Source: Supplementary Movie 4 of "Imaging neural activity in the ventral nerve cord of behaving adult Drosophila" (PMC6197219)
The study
The authors open the dorsal thorax of adult female Drosophila, removing flight muscle and part of the gut, so that 2-photon microscopy can reach the ventral nerve cord and neck connective while the tethered fly moves its legs on an air-supported foam ball.

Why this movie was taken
It shows one x-z (coronal) section of the cervical connective, the tract carrying descending and ascending axons between brain and nerve cord. All neurons express GCaMP6s (cyan, brighter when calcium rises) and tdTomato (red, activity-independent anatomical reference) under GMR57C10. Top left: fluorescence. Top right: GCaMP6s %ΔF/F, colour bar blue (low) to red (high). Bottom left: side-view infrared video of fly and ball, clock in seconds. Bottom right: forward (red), sideways (blue) and rotational (green) velocities from ball motion; the dashed vertical line appears to mark the current time. Images were computationally registered to correct tissue movement. Playback is 4x real time. No scale bar is visible in the frames supplied.

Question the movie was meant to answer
Can signals from fibres in the connective be recorded during behaviour, and how do they relate, if at all, to the fly's movements?

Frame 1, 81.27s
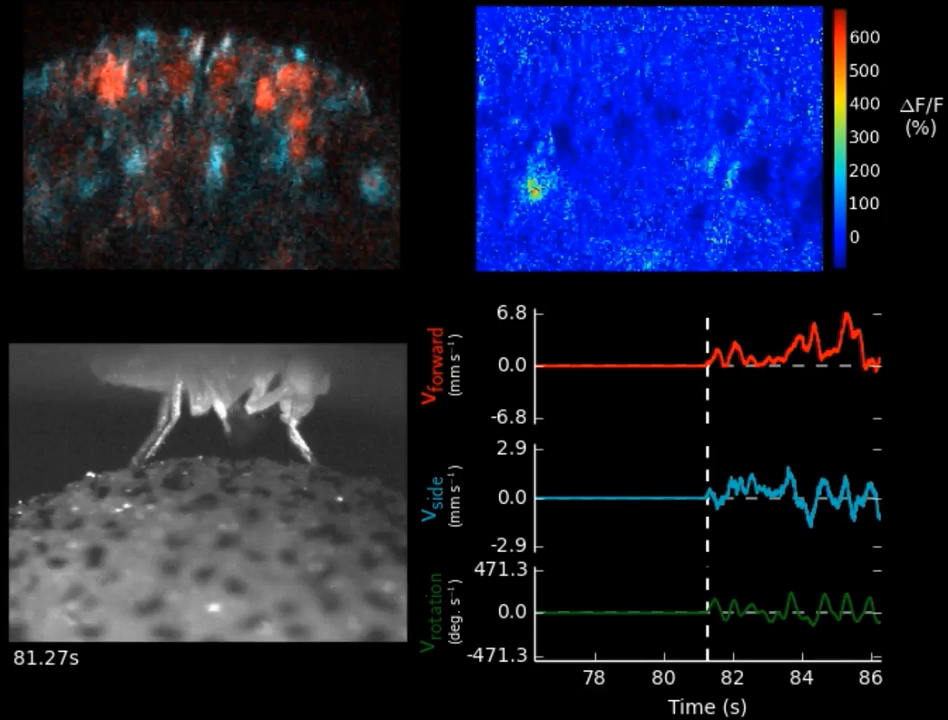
The cervical connective is the neck bottleneck between brain and nerve cord. Descending axons carry commands to the cord's leg circuits, and ascending axons return information about limb and body state. In this coronal section the fibres run through the plane, so each bright patch is one axon cut across or a small bundle. Spikes admit calcium through voltage-gated channels, which brightens GCaMP6s over tenths of a second and fades more slowly. tdTomato ignores calcium, so it helps separate activity from tissue shift. With a pan-neuronal driver, fluorescence alone cannot tell descending from ascending fibres. The experiment asks whether these signals track walking.

Activity is now sparse. One lateral cluster stands roughly 300–400% above baseline, and a weaker pair of patches is raised on the opposite side, while most of the tract sits near zero. Several GCaMP-bright profiles show little ΔF/F, so brightness here partly reflects expression or resting calcium. The strongest cluster is dim in raw fluorescence, and a low baseline may inflate its percentage.

The fly stands with legs on the ball, at near-zero velocity, just before the plotted walking and turning begin. The perfectly flat earlier traces may be padding before the clip, so prior rest is uncertain. One frame cannot say whether this activity drives or reports movement.

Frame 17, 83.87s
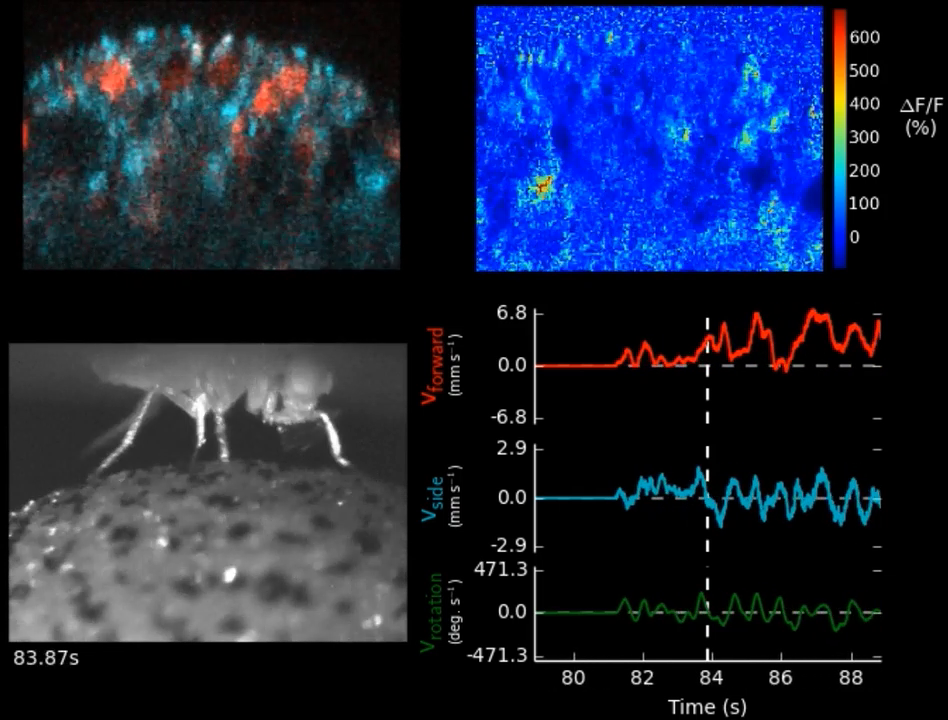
The fly has begun to walk, changing its stance and driving the ball forward in fits while rotation swings back and forth, and calcium is probably rising in many fibres of the connective. Averaged over the section, GCaMP6s brightens by about half between 81.27 and 83.87s, while tdTomato stays level or dips slightly. Sliding fibres through the plane should change both labels, so this broad rise probably reflects more spiking. It continues through the lull before 83.3s, as expected if some activity persists and GCaMP6s decays slowly.

The bright lateral cluster behaves differently. Its core exceeds 600% ΔF/F from 81.41s, shrinks sharply at 82.67s and returns by 83.34s, but tdTomato at the same spot roughly doubles, halves and doubles again with it. A labelled bundle is therefore probably sliding into and out of a spot whose baseline is dim; calcium may also rise inside it. The neighbouring dorsal patch vanishes between successive images at 82s, too abruptly for GCaMP6s decay. In other flies, most recorded descending neurons encode walking [PMC9605690], and ascending neurons predominantly do too [PMC10076225], so the broad rise could be either.

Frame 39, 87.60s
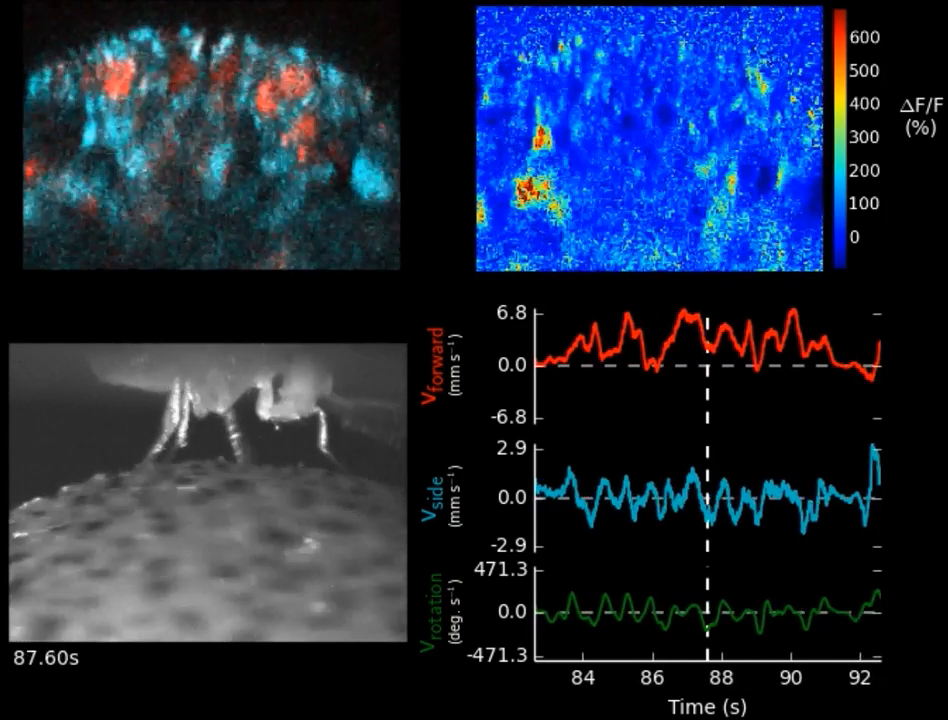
The fly keeps walking through a brief pause near 86s, and the connective's overall GCaMP6s climbs by about another quarter while mean tdTomato stays roughly level. The half-second pause barely dents it, probably because it is too short for calcium and GCaMP6s to clear. Many axons therefore seem engaged across the whole bout, not in step with moment-to-moment speed.

The lateral cluster instead flickers. It collapses at 84.54 and 86.00s, returns at 86.27s and is gone again in the next image, at 86.34s, while the fly is already speeding up. tdTomato there drops to roughly a third in the same step, so the bundle has probably slid away; this dip cannot be read as silence during the pause. The medial patch on the opposite side brightens when the cluster dims, and tdTomato brightens there too, so it probably marks the same displacement.

By 87.60s the fly has slowed to 2–3 mm/s and rotates the opposite way. The cluster exceeds 600%, a patch lights dorsal to it and the medial patch disappears. The dorsal fibres carry much GCaMP6s but little tdTomato, so a turn-related rise is possible, though surrounding landmarks deform in the same image.

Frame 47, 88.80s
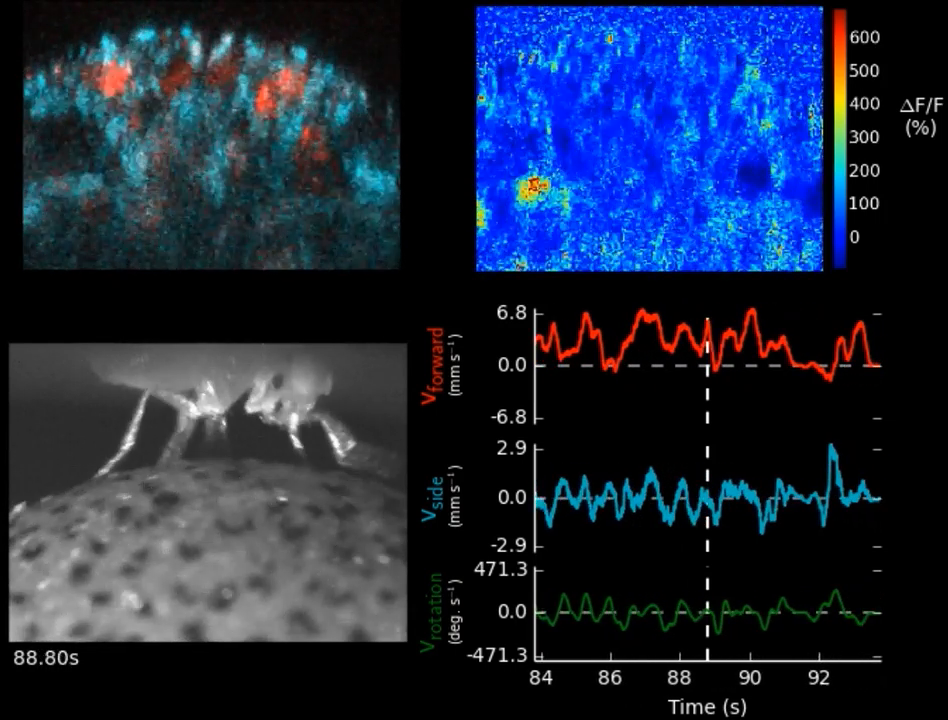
The fly walks without stopping, and the connective stays in a high-calcium state. Section-wide GCaMP6s remains near the level reached by 87.60s while forward speed rises from 2–3 to about 5 mm/s, sags and climbs again, and mean tdTomato dips only slightly. These axons as a group therefore seem to report that the fly is walking more than how fast, although GCaMP6s decays slowly enough to smooth over spiking tied to single strides.

The lateral cluster holds at about 400–600% ΔF/F, but tdTomato there also stays raised. Its steadiness probably means that the connective is resting in its displaced, walking position, so it adds little evidence about spiking.

The smaller patches flicker. The dorsal patch fades in the image after 87.60s, is back by 88.70s, and is gone at 88.80s. A patch at the opposite edge vanishes in that last step too. GCaMP6s does not normally dim so fast, and tdTomato profiles deform over the same step, so fibres are probably shifting through the plane. This weakens the suggestion that the dorsal patch carries turn-related signals.

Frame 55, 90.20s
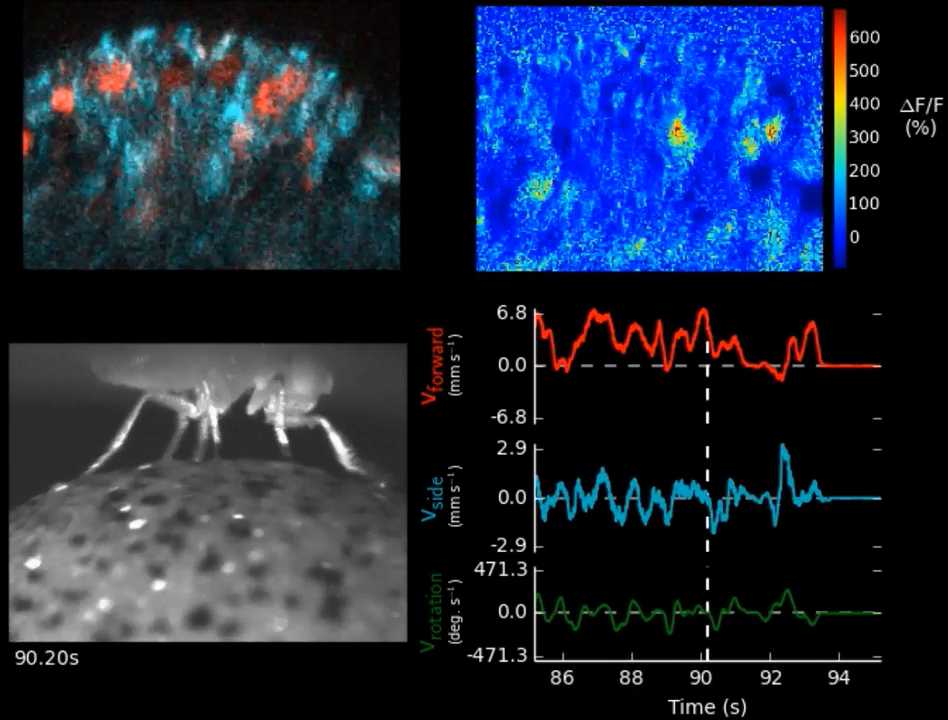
The fly halts for an instant and runs again, and the bright profiles in the plane change places while overall calcium hardly moves. Section-wide GCaMP6s stays high and nearly flat from 88.80 to 90.20s, through zero speed near 89s and a peak near 7 mm/s, so the broad signal again follows the walking bout and not speed. The stop is probably too brief for calcium to clear.

The lateral cluster is strong at 89.14s, weaker by 89.54s and about 200–400% ΔF/F at 90.20s. tdTomato at the same spot falls with it, so the bundle is probably sliding away and the loss does not count against a link with walking.

On the opposite side, a medial patch appears between 89.44 and 89.54s and strengthens to 500–600% by 90.20s, joined by a pair nearer the edge. tdTomato in the medial patch more than doubles at its appearance and rises further as it peaks. The patch is therefore best explained by a labelled profile moving into the plane, with no need for rising calcium.

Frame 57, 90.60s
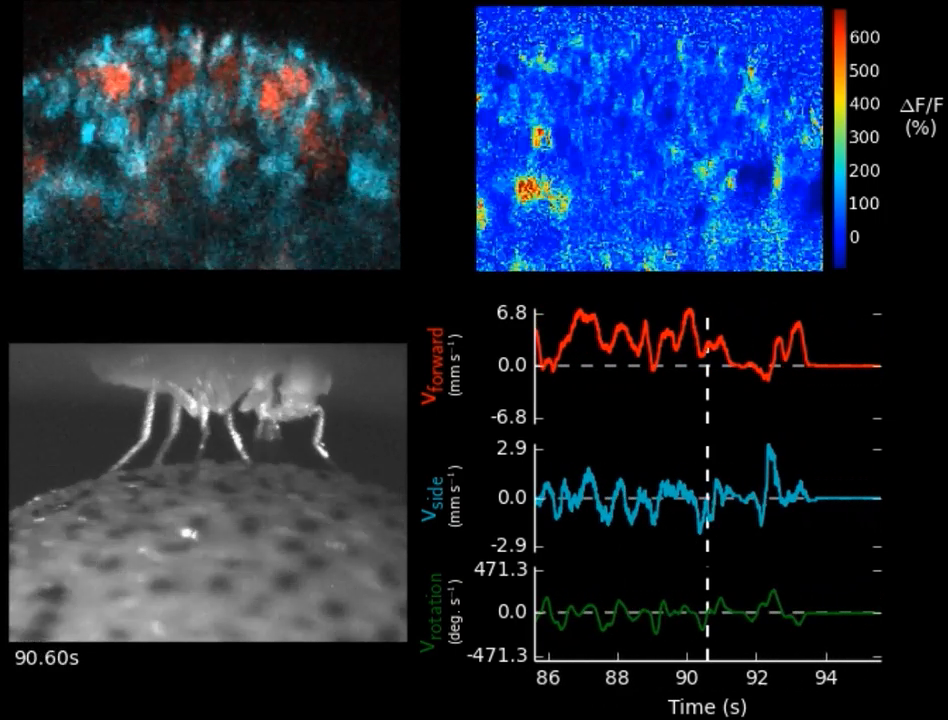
The fly slows from its run, stepping on at 1–4 mm/s while it sidesteps and swings through a brief turn, and the connective slides back to its earlier walking position. Between 90.20 and 90.33s the lateral cluster regains 500–600% ΔF/F, the medial patch vanishes and the edge pair largely fades. tdTomato more than doubles at the cluster and falls sharply at the medial patch in the same step, faster than GCaMP6s normally changes. Both the cluster's earlier weakening and its recovery are therefore probably displacement, so neither tests its link with walking. Section-wide GCaMP6s, less tied to any one profile, stays high throughout.

By 90.60s the patch dorsal to the cluster lights to roughly 400–600%, as a compact GCaMP6s-bright profile. It follows a turn in the same direction as at 87.60s, so a turn-related signal is possible. These fibres contain too little tdTomato to test that directly, and their earlier flicker from image to image makes a small local shift at least as likely.

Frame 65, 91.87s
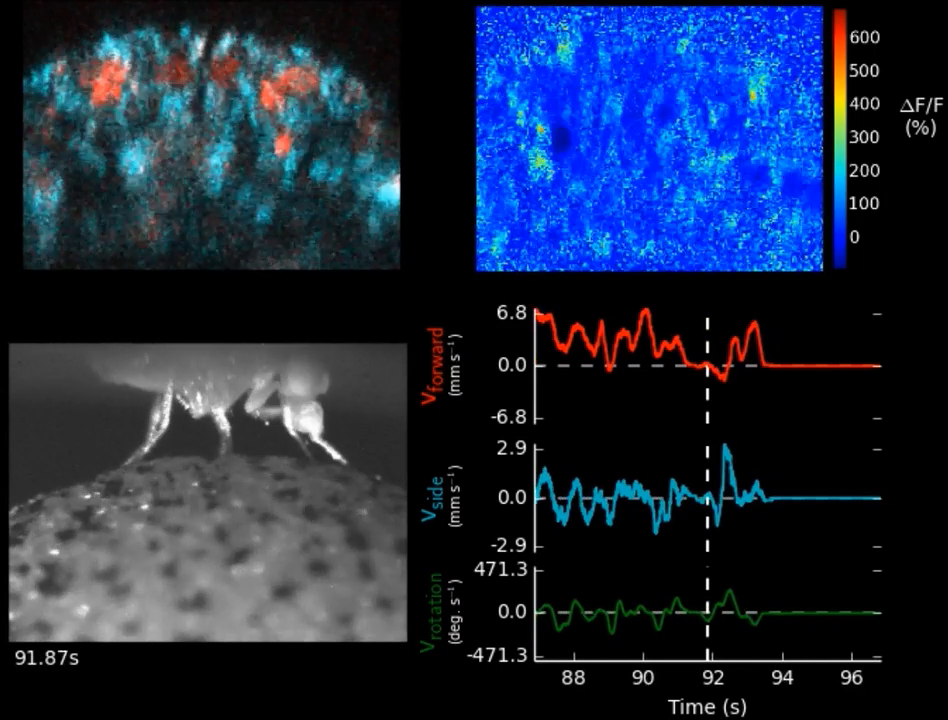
The fly stops walking, yet its connective stays calcium-rich while one labelled bundle moves. Forward speed falls from about 3 mm/s near 91s to almost zero by 91.3s, and a bright, rounded structure, probably the extended proboscis, swells beneath the head by 91.67s beside the forelegs. Section-wide GCaMP6s remains near its walking level at 91.87s, as expected half a second after stopping if calcium and GCaMP6s clear slowly.

The lateral cluster dips near 91.10s, is back at roughly 500–600% ΔF/F by 91.20s, is mostly lost by 91.67s and is at baseline by 91.87s. tdTomato at that spot falls to about a third, while a profile bright in both labels appears at the same side's lateral edge. The bundle has therefore probably slid outward toward a resting position, still bright with GCaMP6s. A compact tdTomato profile appears opposite at the same time. The cluster's loss is thus evidence about position, not about the end of spiking.

The dorsal patch vanished by 90.67s, one image after it lit, too fast for GCaMP6s decay, which leaves its link to turning doubtful.

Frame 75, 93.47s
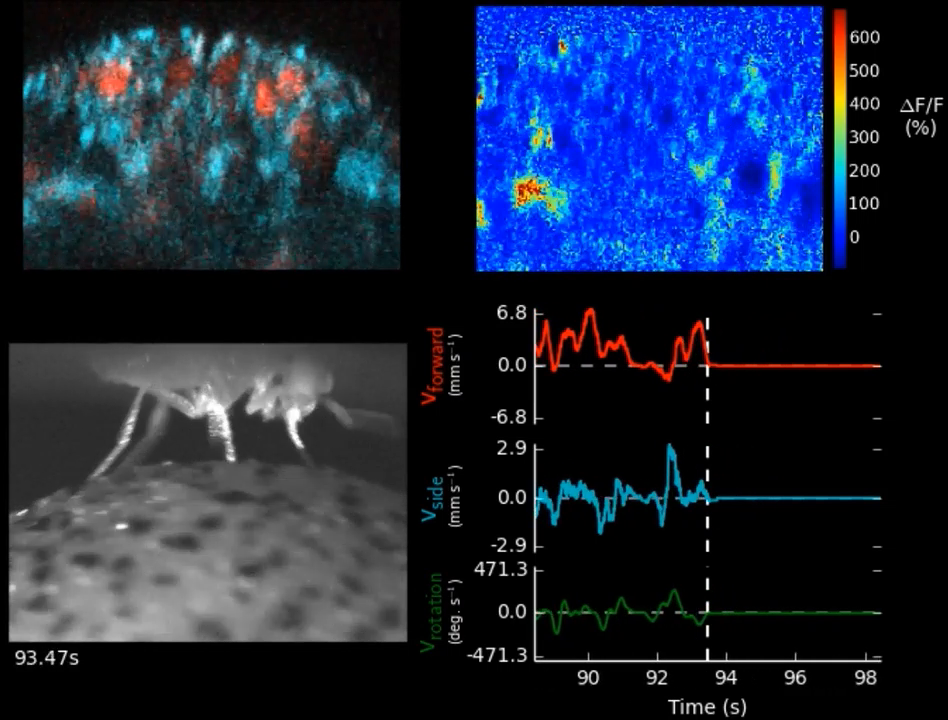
The fly backs up and sidesteps, then walks forward again, and overall calcium stays high through both. Section-wide GCaMP6s changes little between 91.87 and 93.47s, so the broad signal survives about −2 mm/s backward movement, a surge of sideways speed and a hindleg reaching back. It is not specific to forward walking, although slow decay carries over some calcium from the earlier run.

The lateral cluster is near baseline at 92.00–92.33s because its bundle lies at the lateral edge, where both labels are bright. It returns at roughly 200–400% ΔF/F by 92.80s and exceeds 600% by 93.47s as tdTomato there about doubles, then doubles again. Forward walking has probably brought the bundle back into this spot, so its return does not show a preference for forward steps. Raw GCaMP6s rises somewhat more than tdTomato, leaving room for a calcium contribution.

A small patch on the opposite side appears by 92.80s, with tdTomato rising there too, and goes as landmarks shift again. At 93.47s the plotted speed is close to zero with a foreleg still in mid-swing, so the fly is finishing its last step.

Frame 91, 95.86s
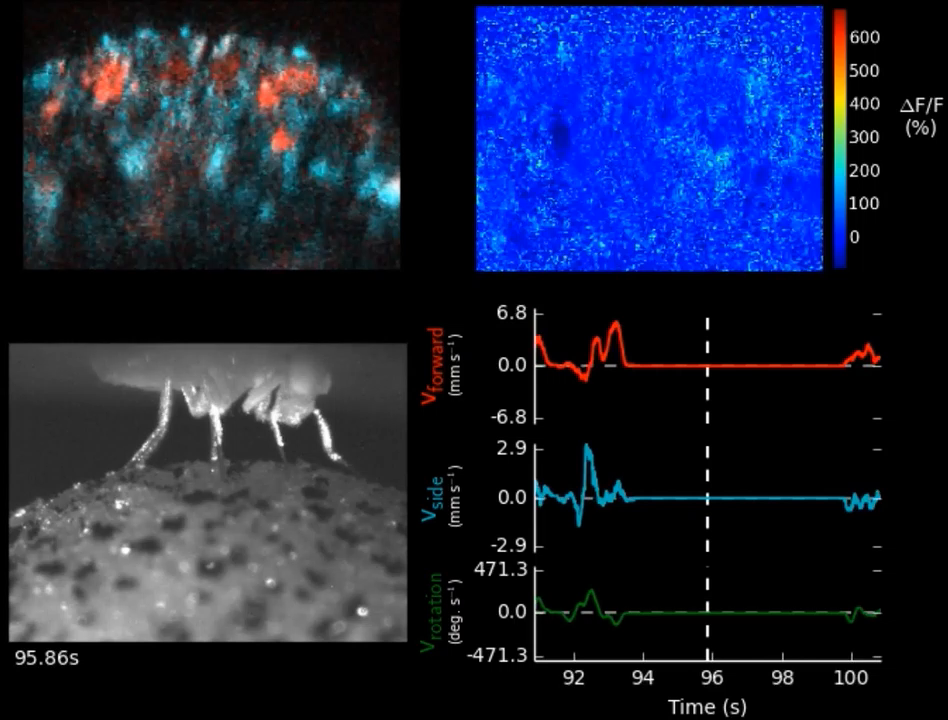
The fly stops and stands still, and calcium begins to drain from fibres throughout the connective. Its legs stay planted from about 94s, and movement resumes near 100s on the trace, so the flat stretch is genuine rest. From 93.47 to 95.86s section-wide GCaMP6s falls by about 15% while mean tdTomato rises slightly. Most of this happens after 94.6s, when landmarks hold nearly still, so falling spiking, calcium clearance and slow GCaMP6s decay are the best explanation. The fade is gradual and spread across profiles on both sides, which supports many axons having been active during walking.

The lateral cluster is lost differently. It drops in steps, from above 600% ΔF/F at 93.47s to a remnant at 93.73–93.97s, little by 94.12s and near baseline by 94.60s. tdTomato there falls at the large steps while the bundle reappears at the lateral edge, bright in both labels. By 94.60s the compact tdTomato profile opposite is back too, as at the 91.87s stop. The connective has returned to its resting position, so this quick loss is mainly displacement and should not be read as calcium decay.

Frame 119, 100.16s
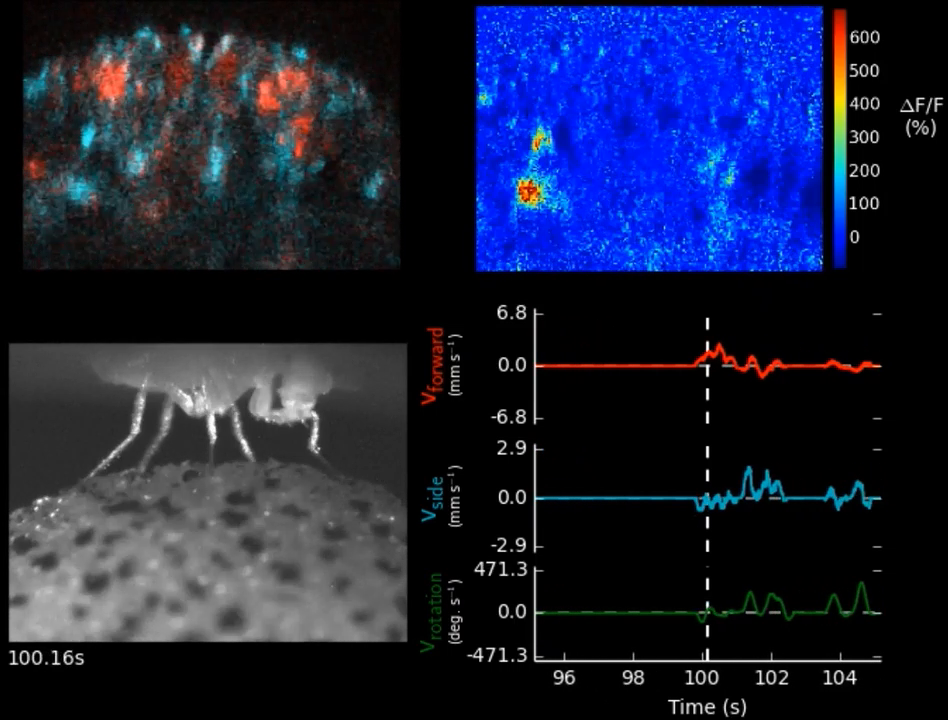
The fly stands still for several more seconds, then starts walking. Calcium in its connective keeps draining at rest: section-wide GCaMP6s falls by about another fifth before 99.8s, halving its excess roughly every 3s, with tdTomato level and landmarks mostly unchanged. The bundle at the lateral edge dims as well. No spontaneous burst interrupts the fade.

Forward movement begins near 99.8s. By 100.16s, at only 1–2 mm/s, the lateral cluster's core exceeds 600% ΔF/F, but tdTomato there rises four- to fivefold in the same image step as the bundle leaves the edge. The compact resting tdTomato profile opposite becomes a longer array, and dark ΔF/F patches mark fibres displaced from their baseline positions. The flash is therefore mainly the bundle arriving in a dim spot. GCaMP6s across the whole lateral band nearly doubles while its tdTomato barely changes, so some calcium rise, or a GCaMP-richer stretch of the bundle, may contribute.

Section-wide GCaMP6s has not risen yet, so the broad signal does not build visibly before the first step, though GCaMP6s rises too slowly to exclude a command. The dorsal patch reaches about 300–500% with little rotation, again weakening a link to turning.

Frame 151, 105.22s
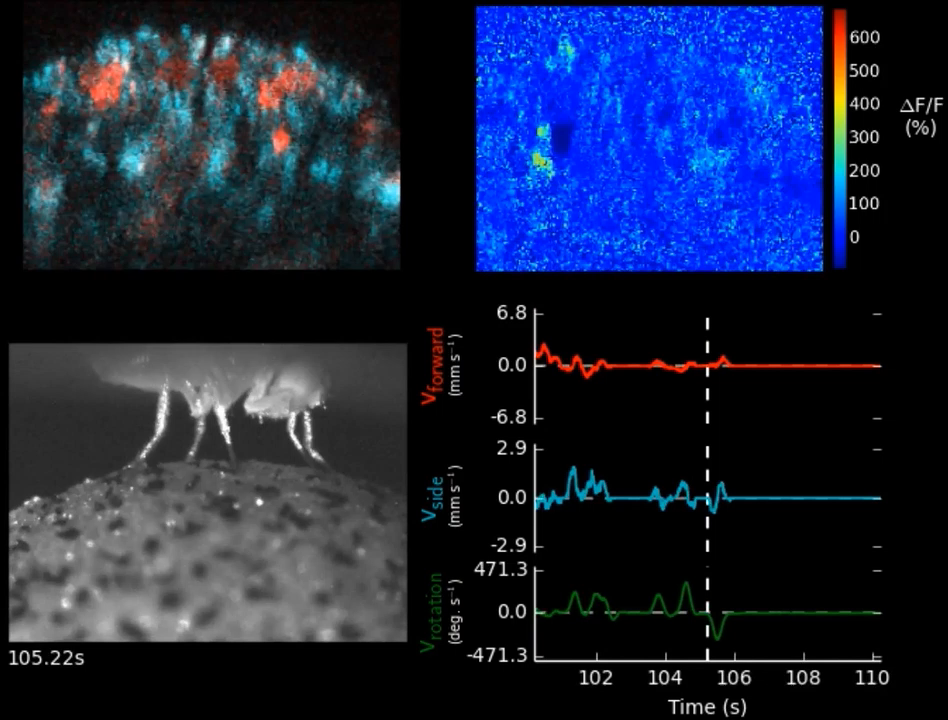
The fly passes from slow walking into short bouts of turning and sidestepping, and calcium rises again across the connective. Section-wide GCaMP6s is still low when stepping begins, climbs from about 100.6s and is roughly a third higher by 102.5s, with mean tdTomato changing little. It stays high through the pause at 102.76–103.49s and the renewed turning. Many axons are therefore engaged by slow stepping and turning as well as by running; the delay behind the first step fits GCaMP6s accumulating as movement continues.

The lateral cluster comes and goes with the position of its bundle. It sinks to about 200–300% ΔF/F at 101.03s, exceeds 600% at 101.86s while the fly turns and sidesteps, vanishes by 102.53s, reappears briefly in a turn at 103.89s, and is weak at 104.32 and 105.22s. tdTomato at the same spot rises and falls with the large changes. Its patchy appearance during turns therefore says little about whether turning recruits these axons. By 105.22s two 300–400% patches border a dark one, again the mark of shifted fibres.

